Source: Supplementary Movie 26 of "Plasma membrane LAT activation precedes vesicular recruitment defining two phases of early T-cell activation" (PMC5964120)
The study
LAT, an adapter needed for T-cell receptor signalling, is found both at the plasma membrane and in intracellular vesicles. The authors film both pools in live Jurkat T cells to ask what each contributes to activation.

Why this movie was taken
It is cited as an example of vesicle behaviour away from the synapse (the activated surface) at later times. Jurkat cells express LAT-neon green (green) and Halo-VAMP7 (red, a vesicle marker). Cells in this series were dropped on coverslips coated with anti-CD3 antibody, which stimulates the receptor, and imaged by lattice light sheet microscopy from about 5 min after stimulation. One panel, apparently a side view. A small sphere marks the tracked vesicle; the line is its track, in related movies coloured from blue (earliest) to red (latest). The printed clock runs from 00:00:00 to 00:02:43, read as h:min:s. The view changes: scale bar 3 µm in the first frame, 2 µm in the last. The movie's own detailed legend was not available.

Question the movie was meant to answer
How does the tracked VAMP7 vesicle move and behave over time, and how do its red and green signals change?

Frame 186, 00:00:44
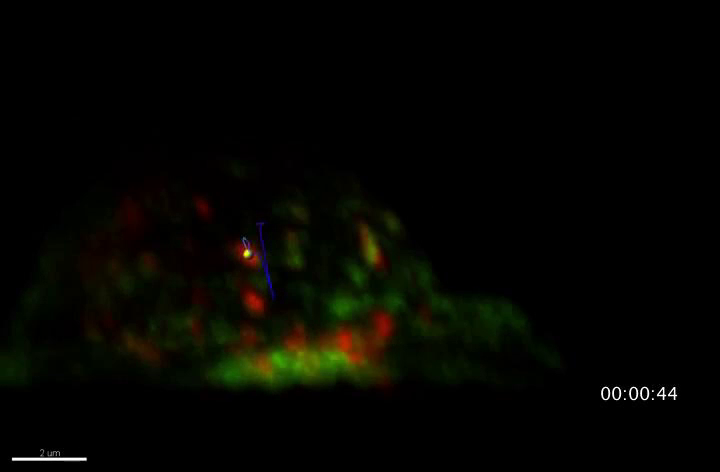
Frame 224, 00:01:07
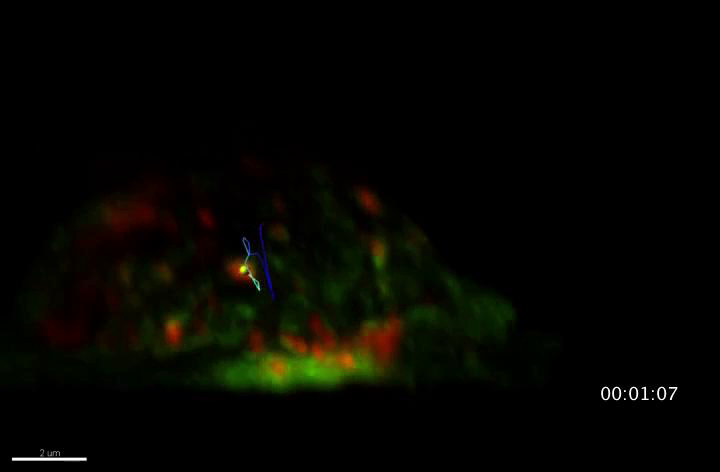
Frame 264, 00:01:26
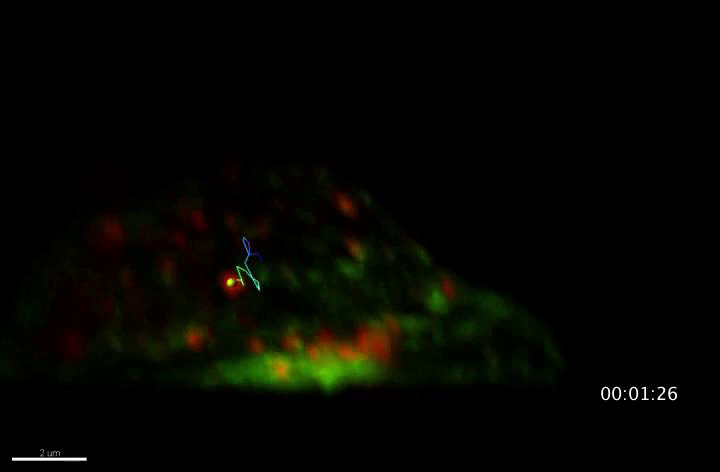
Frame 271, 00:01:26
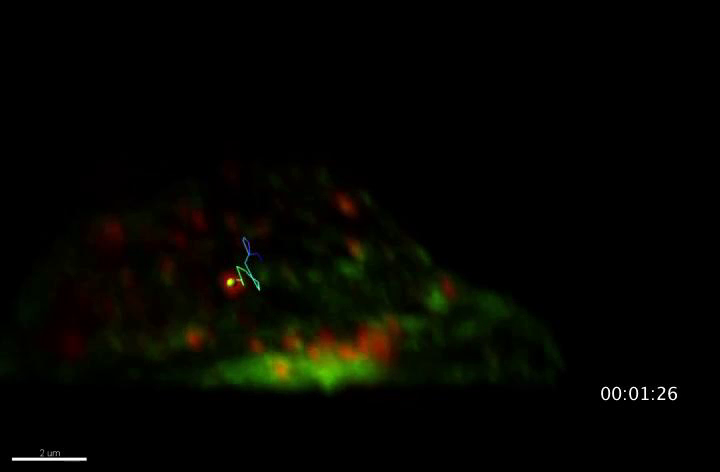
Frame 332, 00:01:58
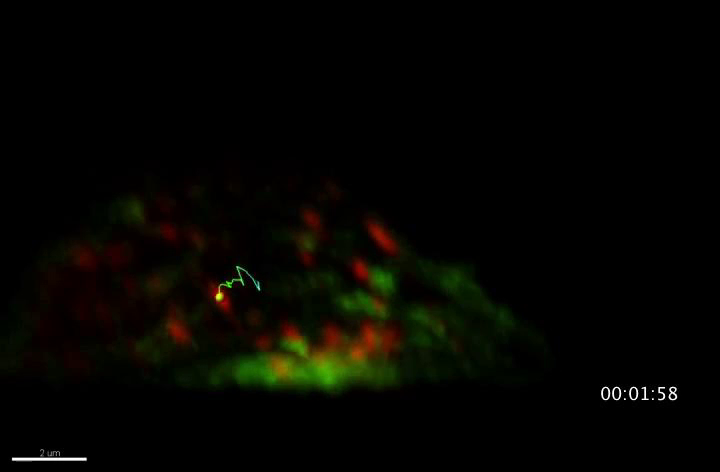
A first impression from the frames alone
The bridge partner may be the vesicle that parks above the contact and resolves into a VAMP7 cap over a LAT streak. Seen: the lower vesicle that twice bridges to the tracked one (48 and 57 s) descends into the cluster and looks mixed by about 64 s. A mixed spot then stays at nearly the same place above the contact (64 to 86 s), becomes richer in LAT at 92 to 96 s, and resolves into VAMP7 above and LAT below from about 102 s. The LAT streak reaches the contact, and streak and cap have largely gone by 134 s. The notes treat these as separate events. Inference: they may be one itinerary, in which a vesicle makes transient contact higher up, travels down, parks for about a minute, sorts LAT toward the membrane side and is then lost. If so, the vesicle that touches the tracked one goes to the synapse while the tracked one stays behind. Against delivery: the contact shows no matching local LAT rise. Identity between time points about 3 s apart is not proven.

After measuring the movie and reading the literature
Touching vesicle may later park above the synapse
In one activated T cell, a vesicle that twice bridges to its neighbour sinks towards the activated surface and, if it is the same object throughout, stays there for about a minute while a spot of the signalling protein LAT brightens beneath it, much like the LAT flares the authors describe elsewhere.

The tests that would decide this, depth tracking through 48-77 s and a comparison with vesicles that never kissed, cannot be run on projected movies. What follows is one event in one cell.

A VAMP7 vesicle bridges to the tracked one at 48 and 58 s, as the authors show in Supplementary Fig. 4b. It then sinks to the cluster above the synapse, arriving at 64 s with LAT overlapping. A VAMP7 spot stays there to about 122 s, moving at 0.023 µm/s in projection against 0.069 µm/s in descent.

Identity is weakest at 67-74 s. Spot VAMP7 drops by 46% and smears; neighbouring peaks brighten, though their regional means do not. Random starts chain unbroken in 54% of trials. Strict one-to-one linking does keep one chain at 61-121 s. I put identity at about 55%.

LAT then rises. Against a reference at the same height it goes from 40/32 at 76 s to 103/25 at 95 s, with VAMP7 flat. Of 9 VAMP7 chains in this layer, 1 has a lasting LAT peak. Two facts weaken a link to arrival: LAT peaks were present at the site at 0 and 13 s, and contact-edge LAT was already high at 51-58 s. From 102 s the colours separate because VAMP7 moves up while LAT stays. This does not support sorting of LAT already carried; gathering from the membrane or an object at another depth fits as well. VAMP7 fades at 125 s and LAT at 134 s, then LAT partly returns; contact LAT shows no gain.

The end state resembles a LAT flare. Movie 27 shows a VAMP7 vesicle over a lasting LAT streak; of three other movies opened, this is the one where I see it. There the vesicle first lies on a VAMP7 strand, but joining is not shown. Fig. 6 describes flares, slowing and, once, fusion beforehand. Fig. 3 does not show this event. The authors leave delivery, docking and endocytosis open.

Both halves are therefore in the source paper. What remains is one possible link between a kiss and a later flare, at 25%. VAMP7-LAT traffic to the synapse is otherwise known at population level. Tracking the original volumes, and tracing other flares back for earlier kisses, would settle it.

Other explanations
The percentages are judgements and overlap.

1. Different objects at one projected place (about 45%). For: VAMP7 drop and smear at 67-74 s, 0.7 µm step during the bridge, crowding, 54% of random starts chain too. Against: one-to-one chain at 61-121 s.

2. Lift or protrusion of the contact membrane beside a VAMP7 vesicle (about 30%, compatible with a flare). For: LAT at this site at 0 and 13 s and at the contact edge at 51-58 s; LAT stays put; authors show lifting in Fig. 6b. Against: a LAT dip remains between streak and contact.

3. LAT object entering from another depth or a clipping edge (about 20%). For: quick onset and loss, partial return at 141-144 s, fewer vesicles than in Supplementary Fig. 4b. Against: the LAT peak stays with this VAMP7 spot for about 40 s, not with 8 other chains.

4. Partial fusion or fission at 67-74 s (about 30%). For: VAMP7 loss and brighter neighbouring peaks. Against: regional VAMP7 in the neighbours does not rise.

5. Registration, time lag or bleaching (about 5%). Against: offset changes at one place, shift is small in 3 of 4 time points, LAT rises against bleaching.

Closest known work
Nearest: PMC5964120 (source, opened): the same kissing event and the same flare type, including fusion of two vesicles before a flare (Fig. 6b). Left as new: only the possible link, in one event, from the Movie 26 kissing partner to the later parked LAT streak.
PMC6599081 (opened at passages): VAMP7/LAT vesicles reach the synapse through GMAP210 tethering; population level, no kissing then parking in those passages.
PMC7916135 (opened at passages): VAMP7 in Golgi-to-synapse LAT traffic, TIRF; differs likewise.
PMC9359993 (opened at passages): kiss-and-run of Rab5/Rab11 vesicles with sorting endosomes, cargo passed on; other cells, no VAMP7-LAT synapse.
PMC8186482 (not opened, abstract listing only): VAMP7 and late endocytic kiss-and-run in HeLa cells.

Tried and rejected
Unbroken linking as proof of identity: rejected, 54% of random starts chain; stricter one-to-one linking supports 61-121 s only. My earlier statement that neighbours gain no VAMP7 at 67-74 s: narrowed, because their peak contrast rises though regional means do not. LAT absent from the parked spot at 77-83 s: narrowed to no separate peak; a small excess persists. Contact LAT rise after streak loss: none. Movie 25 as a second view of this cell: identity not shown. Constant registration error: rejected. LAT sorting out of the vesicle: not supported. Movie 28 flare as a check: not readable in this view.

